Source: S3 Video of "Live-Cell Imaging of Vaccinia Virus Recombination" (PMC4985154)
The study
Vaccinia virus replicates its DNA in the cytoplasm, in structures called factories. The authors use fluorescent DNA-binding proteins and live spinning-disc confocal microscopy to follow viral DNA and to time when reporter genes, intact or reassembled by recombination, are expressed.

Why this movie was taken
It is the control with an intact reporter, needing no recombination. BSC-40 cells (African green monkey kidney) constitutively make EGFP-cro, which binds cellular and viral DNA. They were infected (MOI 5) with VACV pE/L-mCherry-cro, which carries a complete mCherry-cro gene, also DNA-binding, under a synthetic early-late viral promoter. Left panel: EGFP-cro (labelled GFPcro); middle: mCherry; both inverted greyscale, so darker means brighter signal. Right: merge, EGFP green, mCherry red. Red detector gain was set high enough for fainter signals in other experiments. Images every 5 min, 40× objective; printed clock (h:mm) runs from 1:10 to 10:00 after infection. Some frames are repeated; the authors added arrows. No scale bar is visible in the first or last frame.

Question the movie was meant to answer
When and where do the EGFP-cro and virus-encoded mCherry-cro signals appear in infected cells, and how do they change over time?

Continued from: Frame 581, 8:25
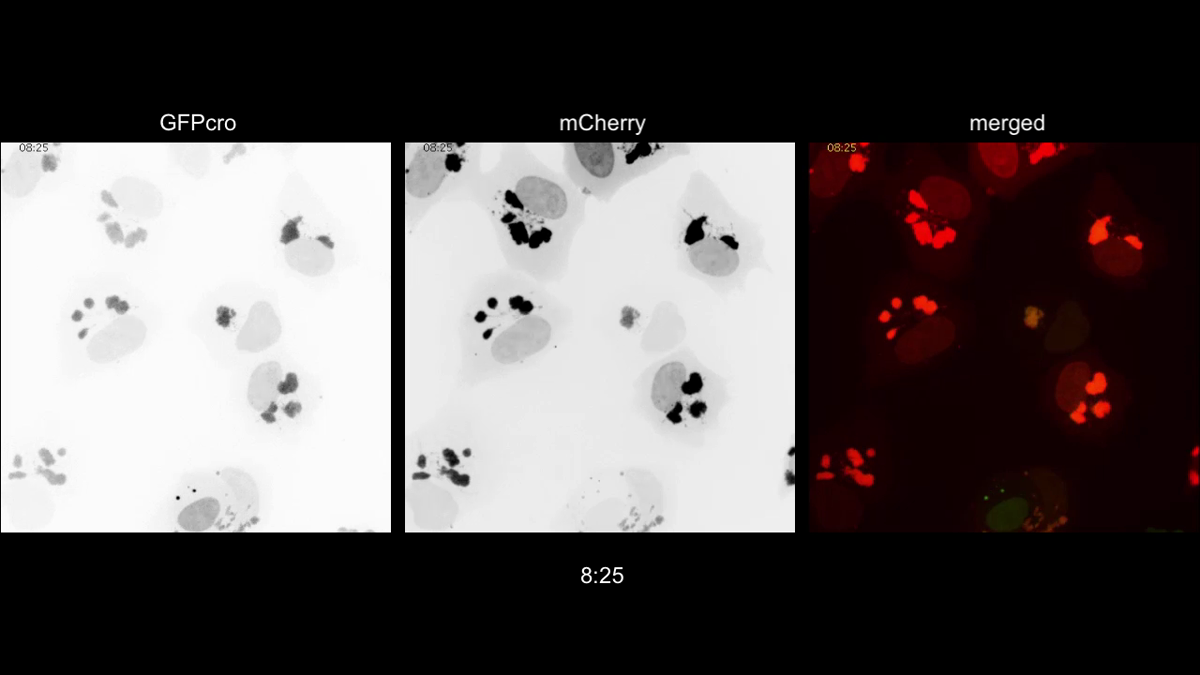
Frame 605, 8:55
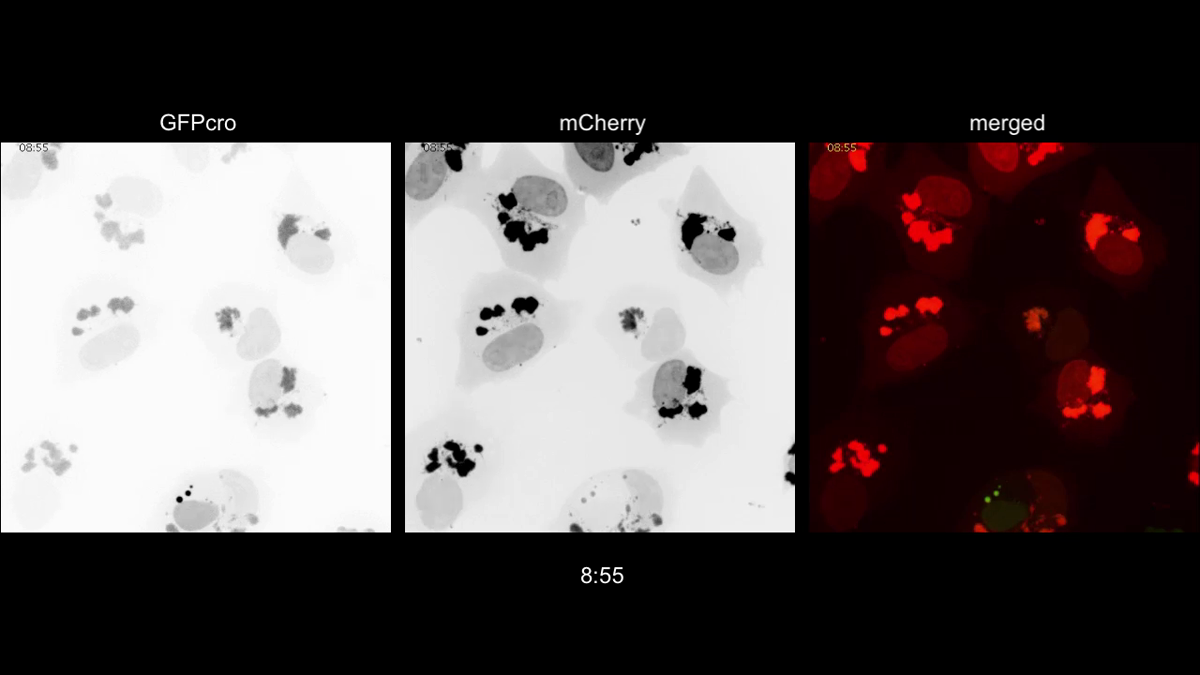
The late-starting round-nucleus cell is now replicating viral DNA: its two EGFP-cro foci enlarge and draw closer while a smaller third lies nearby, meeting the growth test. Its nuclear EGFP-cro drops as they brighten, which fits viral DNA drawing cro from chromatin, though bleaching may add to the loss. mCherry-cro clearly matches the foci by 8:30, within about half an hour of their appearance, much as in the first cells. Since its nucleus already held reporter, this lag is the time needed for existing protein to gather on enough new DNA to be seen, not the time needed to start expression. The merge shows the foci still dominated by EGFP-cro.

In the elongated-nucleus cell, two separate outer factories approach and touch by 8:55, probably starting to fuse. The lobed cell's factory frays into lobes as its mCherry-cro climbs steeply, so loosening precedes its strongest reporter expression.

Reporter also rises in the lower-left and large lower cells. Short threads and specks persist around the older factories, consistent with continued dispersal of viral DNA.

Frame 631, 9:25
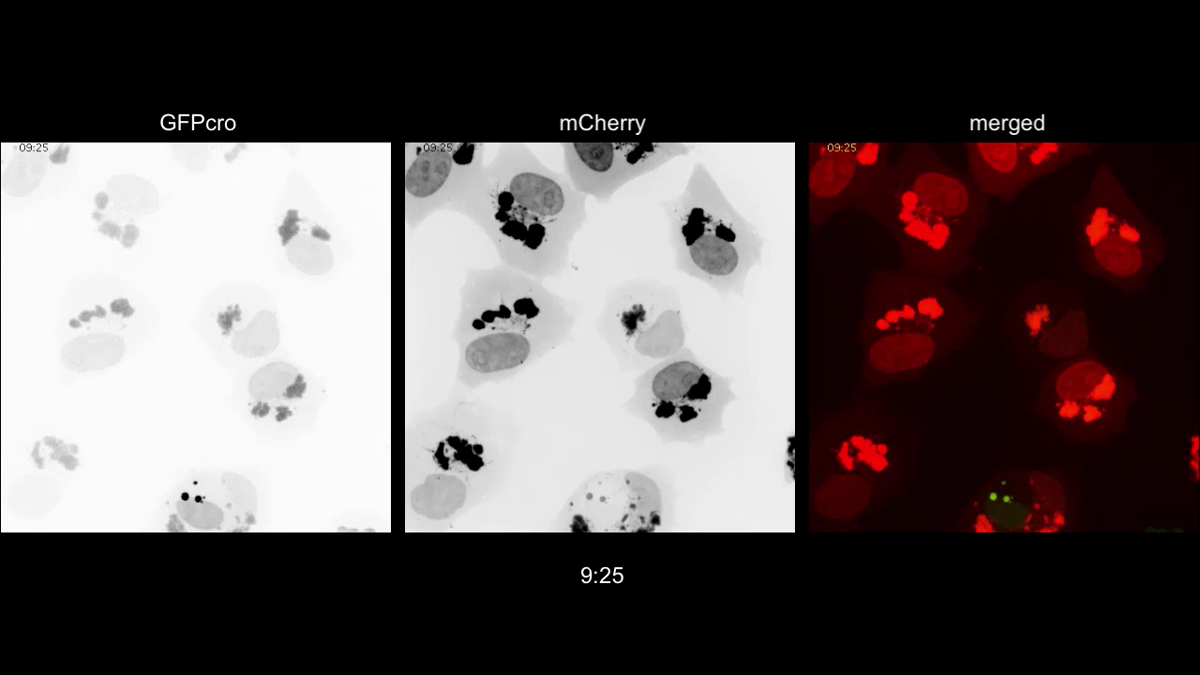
The lobed cell has now caught up with late expression. mCherry-cro builds on its granular factory until viral reporter outweighs EGFP-cro in the merge, with only a trace in the nucleus. That fits viral DNA capturing the new protein first, with chromatin filling later as in the leading cells.

Fusion is not automatic. In the round-nucleus cell, the two larger foci separate again by about 9:05 and remain apart at 9:25 with the smaller third. The approach I noted was not the start of merging. They are still EGFP-rich with faint mCherry-cro, so expression is rising slowly.

In the elongated-nucleus cell, the joined factories hold together and the small outer one closes on them, forming a near-continuous row. Thin mCherry-cro streaks come and go outward from factories there, in the lobed cell and in the lower-left cell. They may be DNA-bearing strands or moving particles, probably microtubule-driven, but virions cannot be identified here.

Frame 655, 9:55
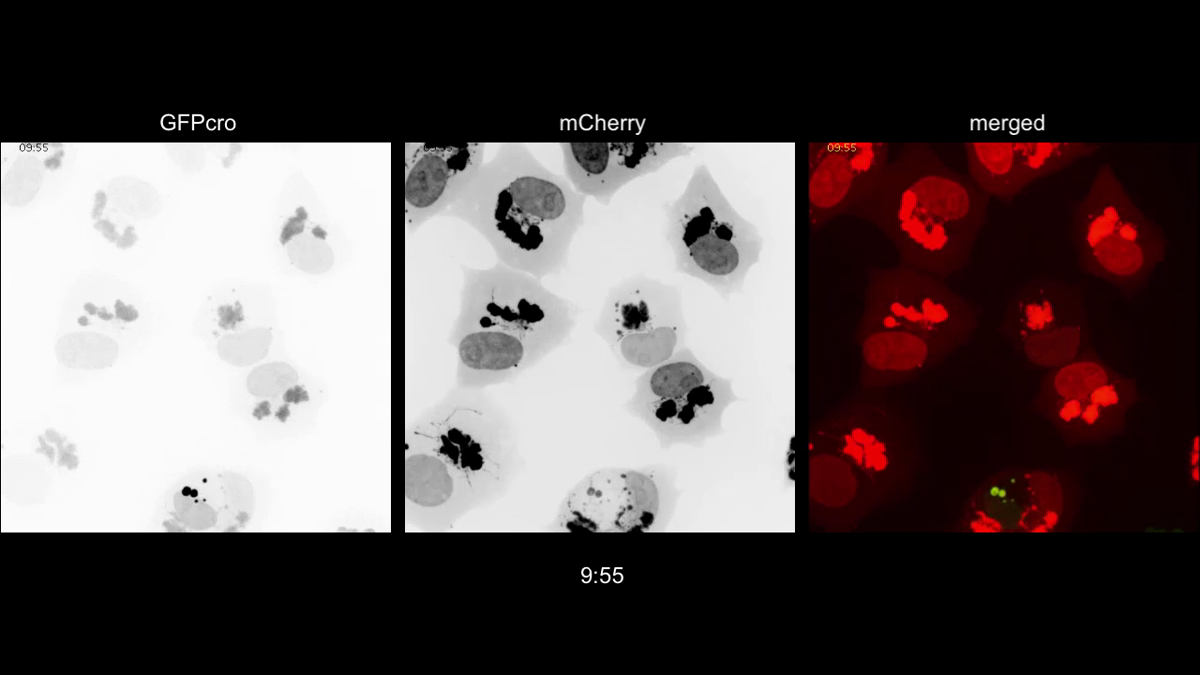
Late-infected cells are now spreading DNA-binding reporter well beyond their factories. In the lower-left cell, thin mCherry-cro threads run from the factory toward the cell edge. One kinked thread lasts from 9:30 to 9:55 while changing shape, so not all of these streaks simply come and go, as I implied. They are probably viral DNA drawn out along microtubules, but filing particles or reporter-filled processes would look similar. The lobed cell's factory sheds separate mCherry-cro granules around itself, consistent with dispersal, while its nucleus loses its deep notch and gains slight reporter haze.

Coalescence continues alongside this: the upper-left cell's factories close into one crescent by 9:45, and the elongated-nucleus cell keeps its linked row.

In the late-starting round-nucleus cell, the two larger foci approach again by 9:45 and touch by 9:55, with small foci nearby. Contact is not yet fusion. They remain EGFP-rich with weak mCherry-cro, so this cell is still hours behind its neighbours.

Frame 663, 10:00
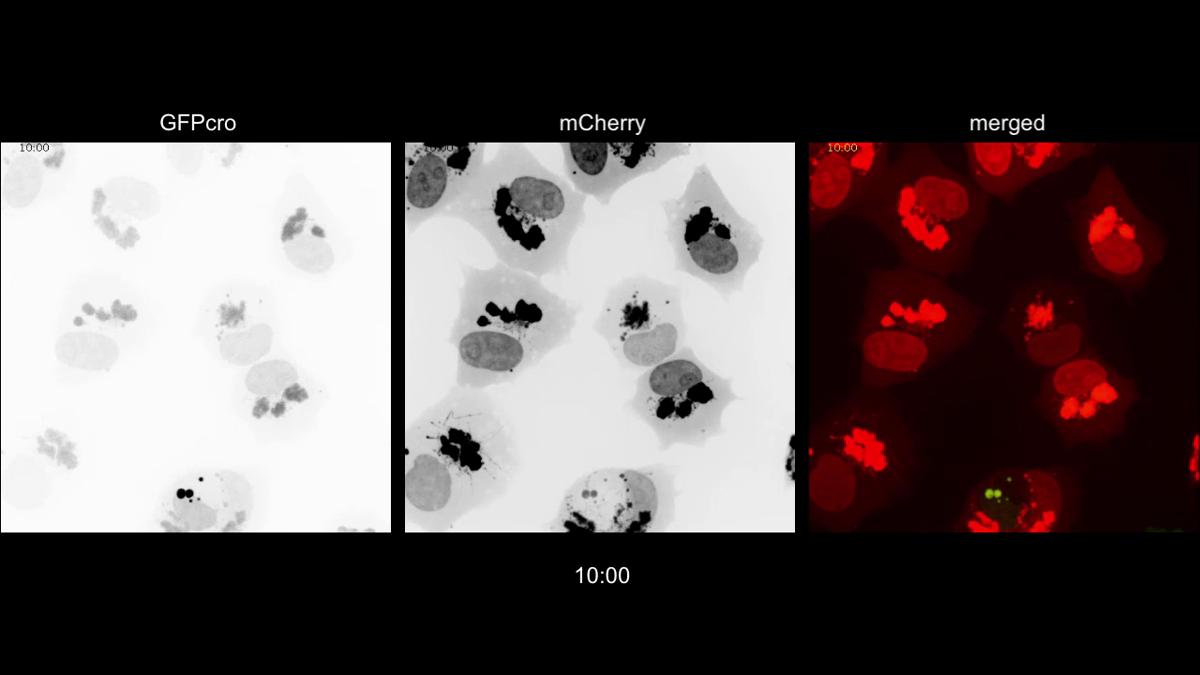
The system ends in late infection, with factories holding steady while the material around them moves within a single five-minute step. In the lobed cell, mCherry-cro granules now lie farther from the factory on both sides; they carry EGFP-cro too, which supports their containing viral DNA. In the elongated-nucleus cell, the thread pointing away from the nucleus is gone. The lower-left cell's long kinked thread is still there but has folded to a sharper angle, so it bends rather than simply vanishing, and shorter threads still radiate around that factory. Such quick change fits flexible strands or filing cargo, probably moved along microtubules, though a shift out of the confocal plane could also hide a thread.

In the round-nucleus cell, the two EGFP-rich foci still touch but keep a waist between them, so fusion remains unproven.

Overall, this control shows reporter expression in two phases. A faint nuclear mCherry-cro haze begins at about 2:35 to 2:55 in the earliest cells, before or alongside the first EGFP-cro foci, and reporter becomes visible on the first factories within about half an hour. It then plateaus, and abundant reporter comes only with a steep rise starting between about 6:00 and 8:00. With no recombination required, this sequence reflects early and late expression alone, and its timing varies by hours between cells.

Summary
Vaccinia replicates its DNA in cytoplasmic factories. Here EGFP-cro supplied by the host reports accessible DNA, while virus-encoded mCherry-cro reports viral expression and then binds DNA itself. At 1:10 EGFP-cro marked only host nuclei; mCherry puncta, probably carried in with the inoculum, then faded. New mCherry-cro appeared first as a faint nuclear haze, from about 2:35 to 2:55 in the earliest cells, before or alongside the first cytoplasmic EGFP-cro foci (2:45 to 3:10). The foci grew by 3:50, consistent with replication of separate founding genomes. mCherry-cro joined the first factories by about 3:20 and marked most by 6:00, but its brightness levelled off in several cells from about 5:30. It then rose steeply, from about 6:00 in the leading cell to 8:00 in the lobed cell, and filled nuclei, probably through late expression from many templates. Meanwhile factories enlarged, became irregular and often coalesced, and EGFP-cro paled in nuclei and older factories. Threads and specks spread around factories from about 7:15. Timing varied widely: one cell showed reporter haze from about 5:20 but its first foci only at about 8:00, and those remained EGFP-rich at 10:00.

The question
The movie answers this clearly for detectable signals. EGFP-cro starts in nuclei (1:10), marks cytoplasmic foci from about 2:45 and growing factories by 3:50, then pales as factories enlarge and mCherry-cro comes to dominate (from about 6:00). mCherry-cro appears in nuclei from 2:35, on the first factories by about 3:20, plateaus, and fills factories, nuclei and cytoplasm late (8:55, 10:00). Reporter therefore does not simply follow replication: early expression precedes or accompanies the first visible viral DNA, and the late surge follows hours later. The movie only partly answers when expression truly starts: carried-over puncta, mCherry maturation and detection limits obscure early synthesis, and one field of cells cannot give a reliable average.

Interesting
First, EGFP-cro pales on factories without needing mCherry-cro. In the upper-left cell the fade began while mCherry-cro was flat, and companion infections that make no detectable mCherry-cro pale too. That cell's total EGFP-cro fell by about a fifth from 6:10 to 8:10 while factory brightness fell by more than half, so a limited pool spread over more DNA is the main explanation (fairly confident; single plane). Stacks through whole cells and an uninfected bleaching control would test it.

Second, the gap between early reporter and visible factories ranged from about ten minutes in the upper-edge cell to more than two and a half hours in the round-nucleus cell. Fewer incoming genomes may slow the transition (a guess; few cells), since in other work higher MOI shortens the step from early to late expression (PMC11347022). Relating genome number per cell to both times would test it. Its early haze preceded every neighbour's late surge, so infection by progeny from these cells is unlikely.

Third, factories touch, part or join, and shed specks and threads, some labelled by both cro proteins. Threads may be viral DNA pulled along microtubules (moderate to low confidence); in other work microtubules run through factories (PMC6964908). Nocodazole, labelled microtubules and virions, and correlative electron microscopy would distinguish DNA strands from moving particles.

